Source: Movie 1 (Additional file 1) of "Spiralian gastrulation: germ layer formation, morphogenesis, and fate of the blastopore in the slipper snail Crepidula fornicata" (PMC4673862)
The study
The authors use lineage tracing and live imaging in embryos of the slipper snail Crepidula fornicata to follow cells during gastrulation and to ask what tissues they later form.

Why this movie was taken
It is part of the basic description of early epiboly, when a cap of small cells (micromeres) at the animal pole lies over large yolky cells (macromeres). One living embryo, not described as experimentally perturbed, is filmed by light-sheet microscopy in lateral view; the cap appears to be uppermost. The zygote was injected with mRNAs for EMTB-GFP (green, binds microtubules, including mitotic spindles) and a membrane-targeted RFP (red, cell outlines). The paper notes that some sensors, including membrane ones, look brightest in the lineage of one cell, 4d; nothing is labelled in the frames. Single panel, about round stage, roughly 60 h after fertilization at about 20 °C. Frame interval for this movie is not stated (5-10 min is given for time-lapses generally); no clock or scale bar is visible.

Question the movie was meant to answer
What do the cells of the micromere cap do during this period, and does the position of the cap's edge change?

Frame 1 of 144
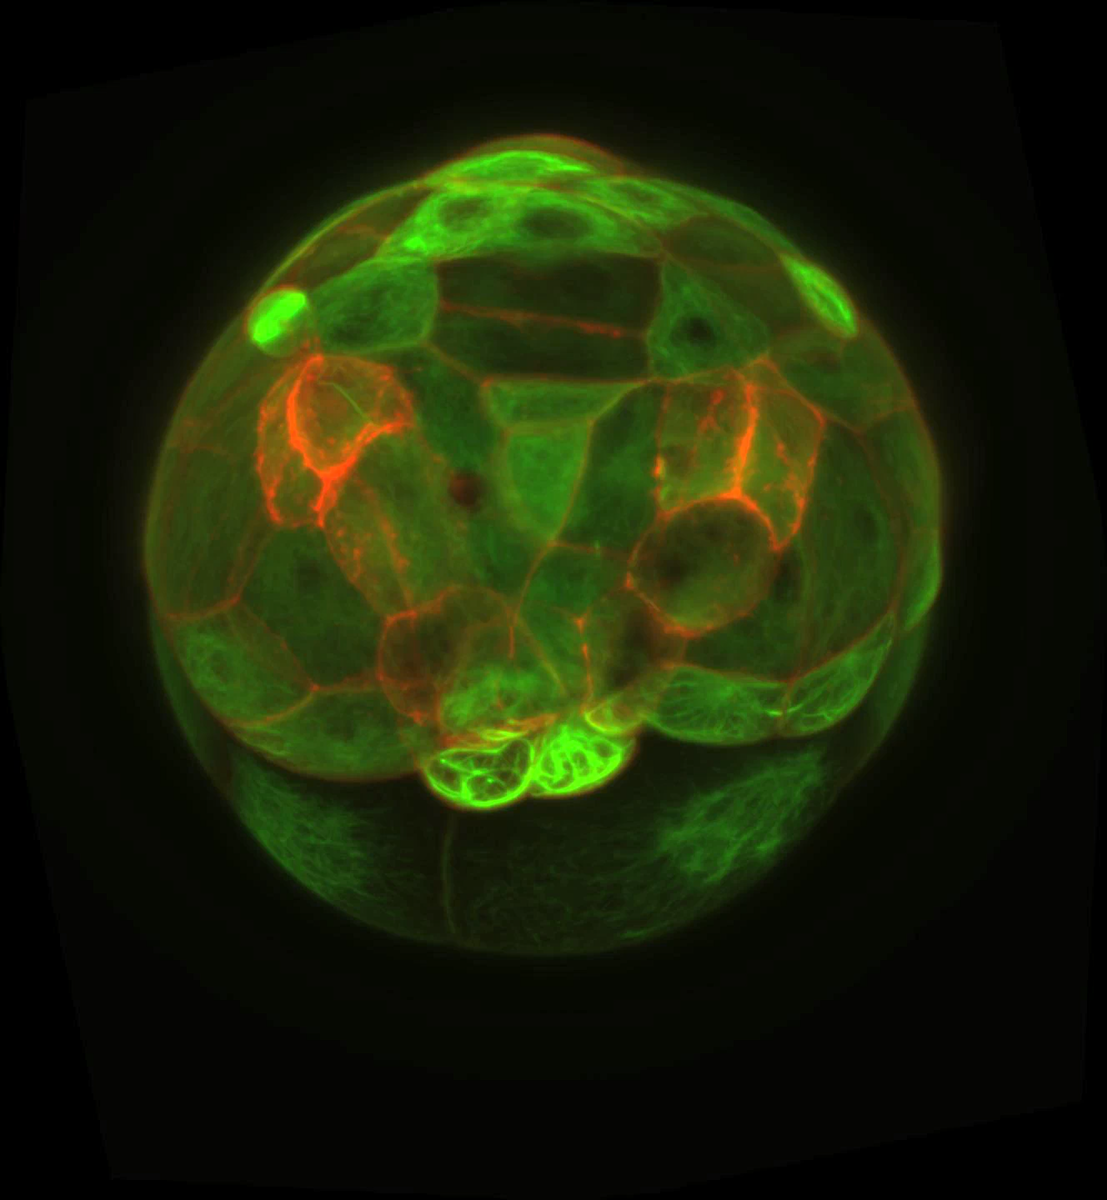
This is a *Crepidula* embryo in epiboly. Small micromeres, born by spiral cleavage at the animal pole, form a cap that spreads over the large, yolky macromeres toward the vegetal pole, where the cap's rim will define the blastopore. In spiralian embryos generally, such a cap can advance by adding cells through division, by flattening and rearranging cells, or by both. EMTB-GFP reports microtubules and therefore spindles, while the membrane RFP outlines the cells, so the movie can test whether divisions accompany movement of the edge.

The cap is already well past the equator: its rim lies over the lower part of the embryo, leaving exposed macromeres with fine microtubule arrays and a boundary between two of them. Most cap cells are in interphase, with broad, flat outlines and dark nuclei excluding EMTB. Division is under way nonetheless: a rounded cell on the upper flank holds a dense microtubule mass, probably a spindle, and a bright bridge between two rim cells looks like a midbody. Two compact, microtubule-rich cells protrude at the rim's midline, so the edge is not uniform. The paired patches of strong membrane RFP are probably descendants of 4d, lying on either side of the midline, which would suggest we face the future posterior-dorsal side.

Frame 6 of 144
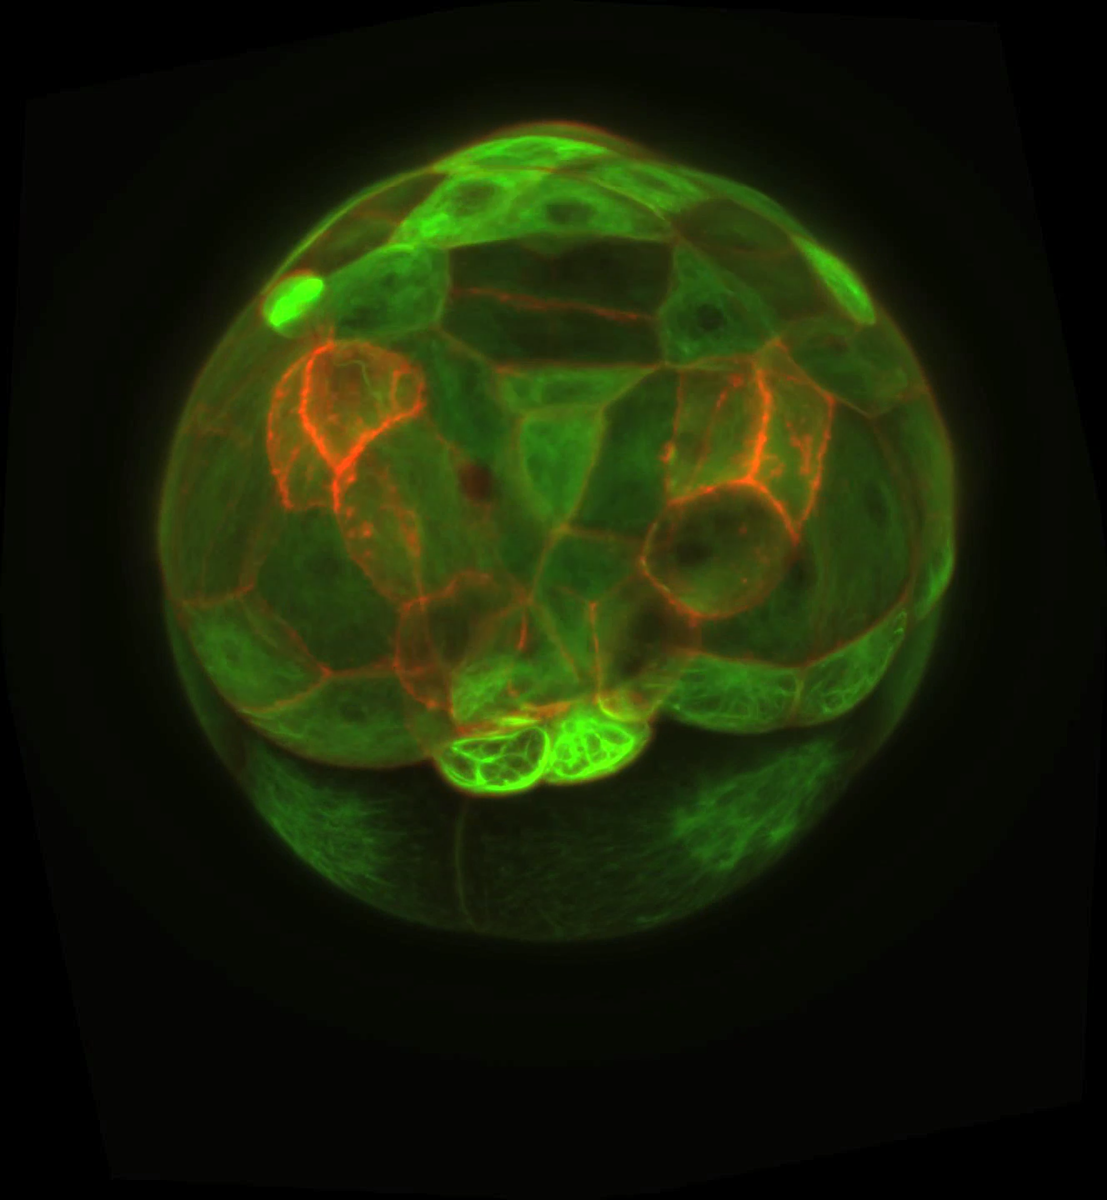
The cap holds its position over this interval while most of its cells stay between divisions. The rim and the boundary between the exposed macromeres shift together with the whole embryo, so this is drift, and epiboly shows no measurable advance. Neighbours keep their contacts, and most cells keep interphase nuclei that exclude EMTB.

The clearest change is between the two flanking rim cells: the bright microtubule bridge fades within a few frames while the membrane between them remains. This supports the midbody reading and suggests its microtubules are disassembling as the daughters complete separation, which adds cells at the margin without visibly moving it.

The rounded cell on the upper flank is waiting in mitosis. Its dense microtubule mass keeps the same length and width, tapers to two ends and is crossed by a dimmer middle band, probably aligned chromosomes excluding EMTB. It is therefore most likely a metaphase spindle held before anaphase. The two compact midline cells keep their cage-like microtubules, and neither shows asters or a spindle, which fits a stable interphase array.

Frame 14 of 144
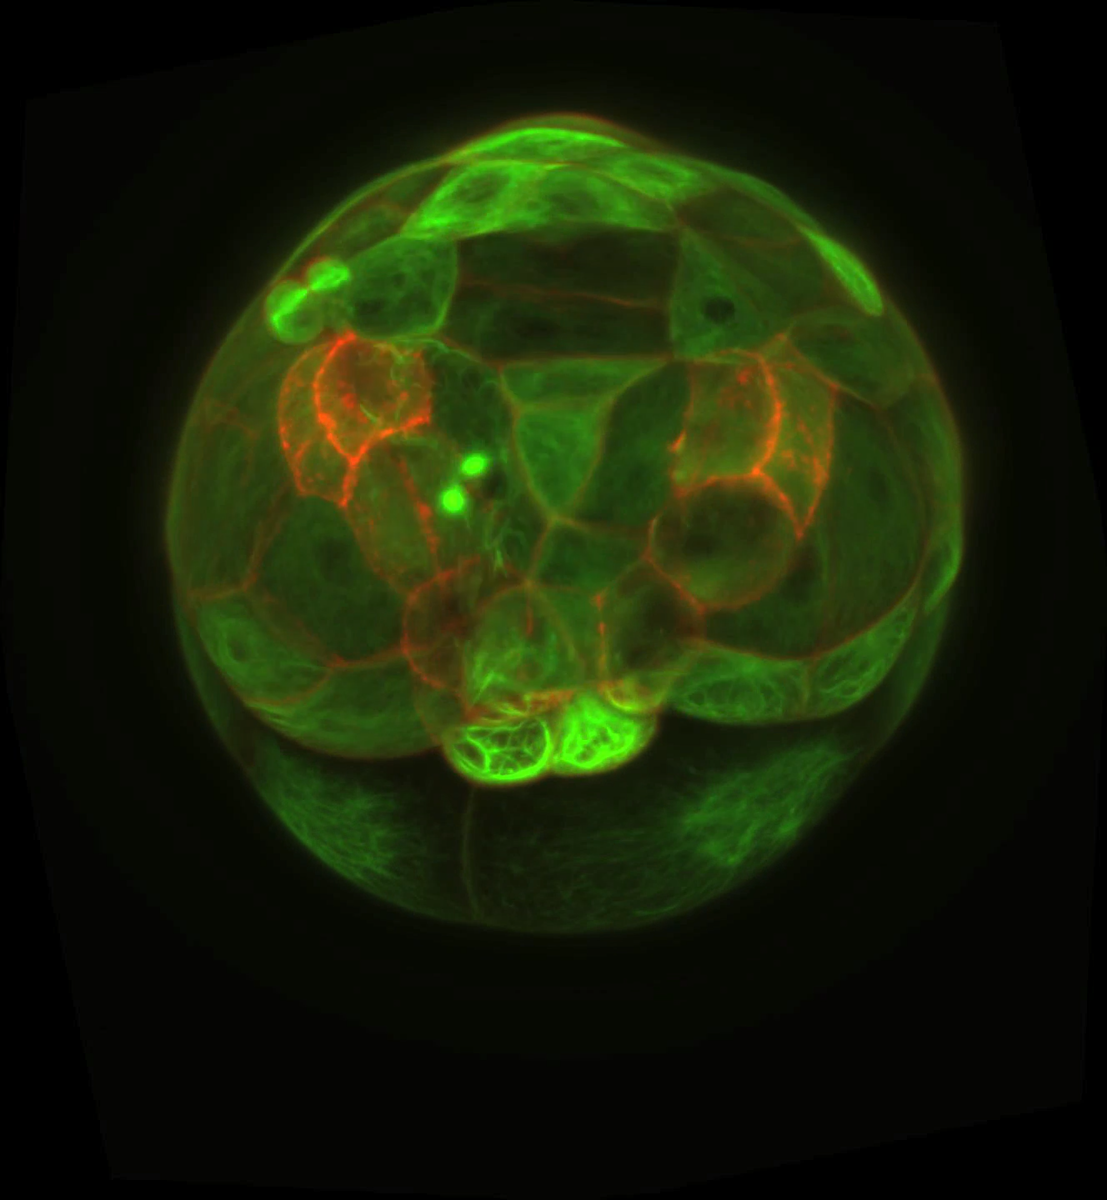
Cap cells are cycling out of step: one completes mitosis as another enters it. The rounded cell on the upper flank ends its long metaphase. Its compact spindle, crossed by a dark middle band that is probably chromosomes excluding EMTB, keeps its length until about frame 11 and then separates quickly into two halves. By now a furrow has pinched the cell into two rounded daughters, their microtubules converging on a narrow bridge, the likely forming midbody.

Beside the midline, a large flat cell has begun prophase. Two EMTB-rich foci appear next to its dark nucleus, then brighten, enlarge and move slightly apart. They are probably maturing centrosomes nucleating spindle asters. The cell's diffuse interphase microtubules thin out at the same time, leaving curled filaments, as expected when tubulin is reallocated to the spindle.

The rim shows no vegetal advance relative to the macromeres, so these divisions add cap cells without measurable spreading yet. The compact midline cells keep their microtubule cages.

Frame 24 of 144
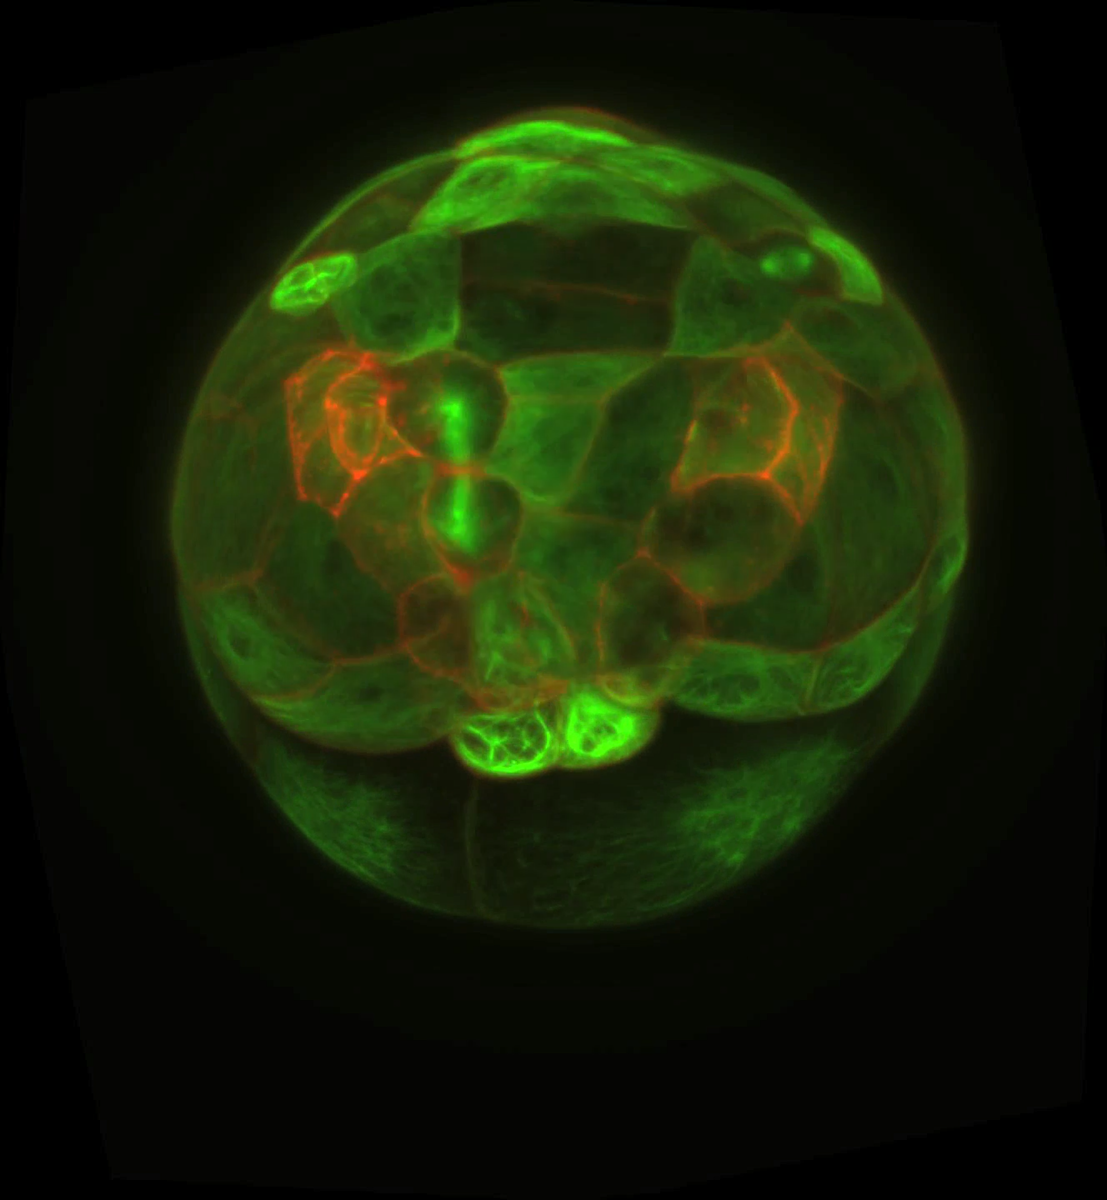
The large cell beside the midline passes from prophase through cytokinesis, placing its two daughters one above the other along the animal–vegetal axis. Its two EMTB-rich asters move apart and build a bipolar spindle, which then lengthens little while a dim central band, probably aligned chromosomes excluding EMTB, persists. Anaphase comes about ten frames after the asters appeared: the poles separate, then a furrow leaves two rounded daughters joined by midzone microtubules. The spindle lies along the cell's long axis, so cell shape may guide its orientation. The adjacent RFP-rich cell narrows as the dividing cell rounds up, probably because it is squeezed or partly overlapped.

On the upper flank, the earlier daughters flatten together and rebuild cage-like interphase arrays. So such cages can follow division, and the rim's midline cells need not be permanently specialised. On the opposite flank, a large, weakly labelled cell forms two asters and then a compact spindle. It is probably not the mirror partner of the flank cell that divided: an EMTB-rich cell lies closer to that mirror position and stays in interphase.

The rim does not move vegetally relative to the macromeres: divisions add cells along the spreading axis without measurable epibolic advance.

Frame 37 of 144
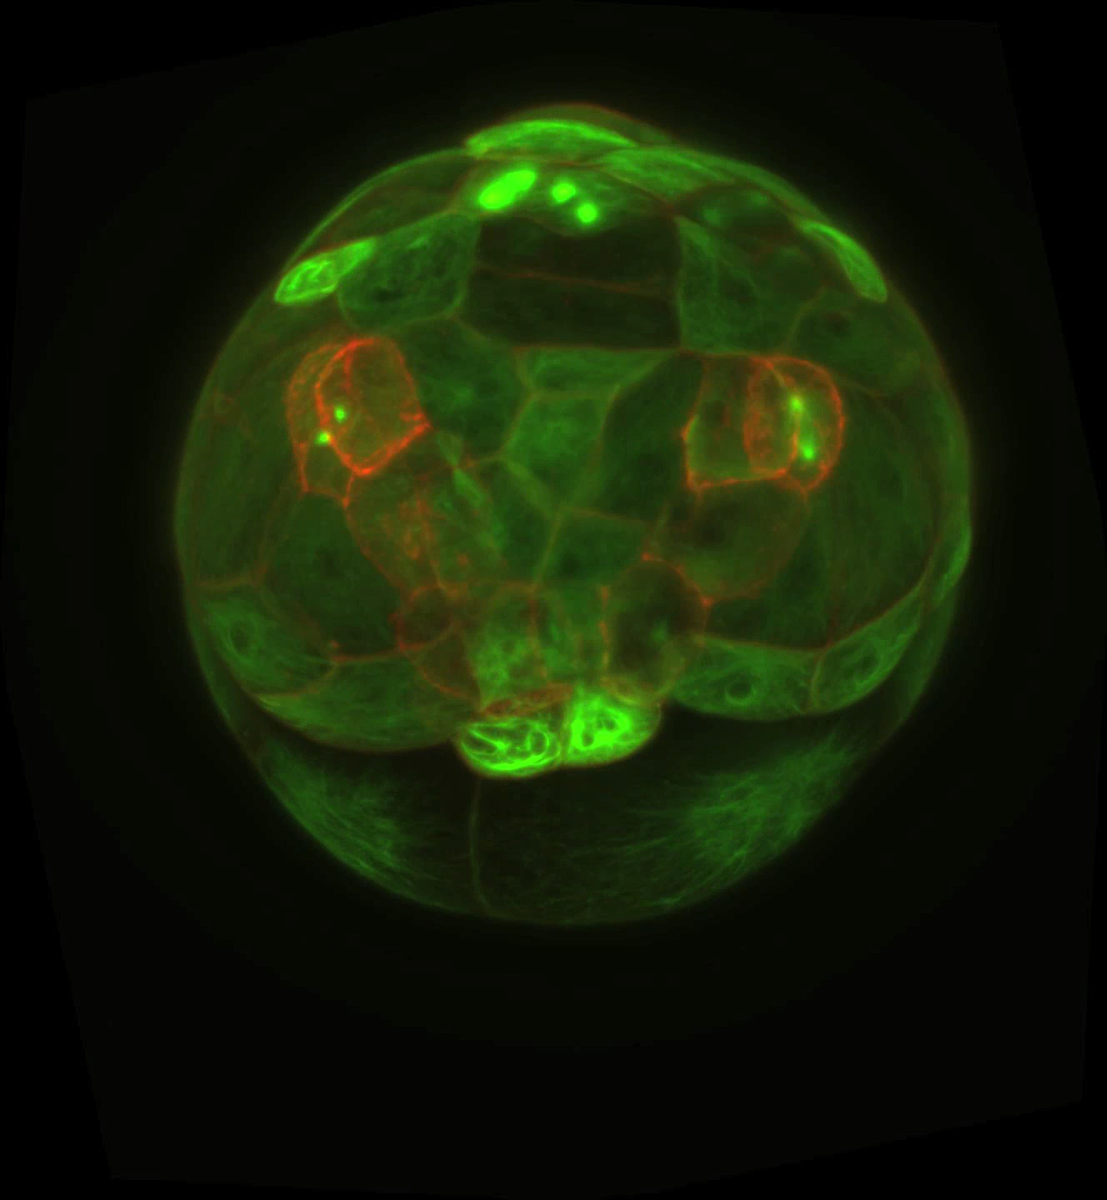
Mitosis now reaches both clusters of RFP-rich cells, the probable 4d descendants. In *Crepidula*, 4d progeny at the tips of the paired mesodermal bands lie deep to the micromere cap (PMC3724503), so these are probably mesodermal divisions beneath it. On one side, two EMTB-rich asters appear, swing towards the animal–vegetal axis and build a spindle within a few frames as the cell rounds up against its neighbour. The opposite cluster shows paired asters about four frames later. In each cluster it is the lateral cell that divides, so the near-synchrony strengthens the 4d interpretation without proving it.

Beside the midline, the two daughters flatten and regain polygonal contacts. Their midzone microtubules condense into a persistent, bow-tie-shaped bridge that tilts as the cells settle, so shape recovers before the bridge disappears. The adjacent RFP-rich cell broadens again, supporting temporary squeezing or overlap by the rounded mitotic cell.

Near the animal pole, one cell assembles a dense spindle and its neighbour later forms two asters. On the opposite flank, the earlier spindle splits into separate fading foci, and the next cell towards the animal pole at once builds a spindle and begins to part its poles. The rim still shows no measurable advance.

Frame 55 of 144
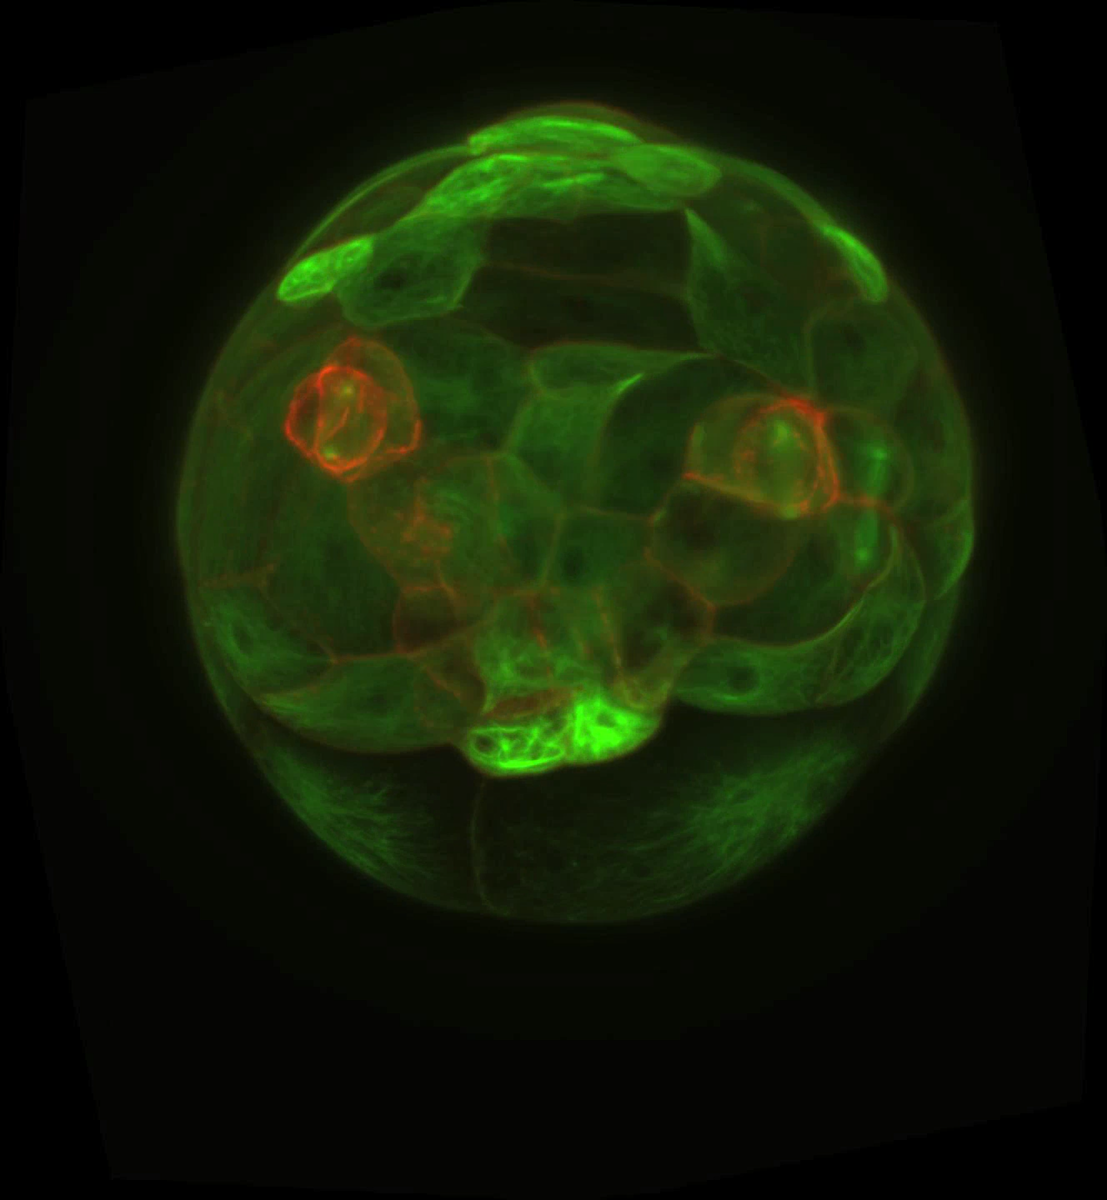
Mitosis runs at different speeds in cap cells and in the probable 4d lineage. Near the animal pole, both mitotic cells divide quickly, then flatten and rebuild filamentous interphase arrays. A lateral cell is similarly fast: its paired asters appear, turn towards the animal–vegetal axis as they build a spindle, and separate about eight frames later, before a new membrane partitions two rounded daughters.

Both RFP-rich, probable 4d-lineage cells instead hold bipolar spindles through the interval, already about twice as long as the lateral cell. On the lateral cell's side, the spindle finally broadens and dims, suggesting that anaphase is near, though no furrow is clear. Perhaps chromosome attachment takes longer, delaying checkpoint release. Their rounded outlines cross those of RFP-rich neighbours, so the cells overlap in depth, as expected of a mesodermal band beneath the cap; that depth may also dim their spindles.

Beside the midline, the bow-tie bridge is gone, consistent with late midbody disassembly. The rim still does not measurably advance, so cell number rises without visible epibolic spreading.

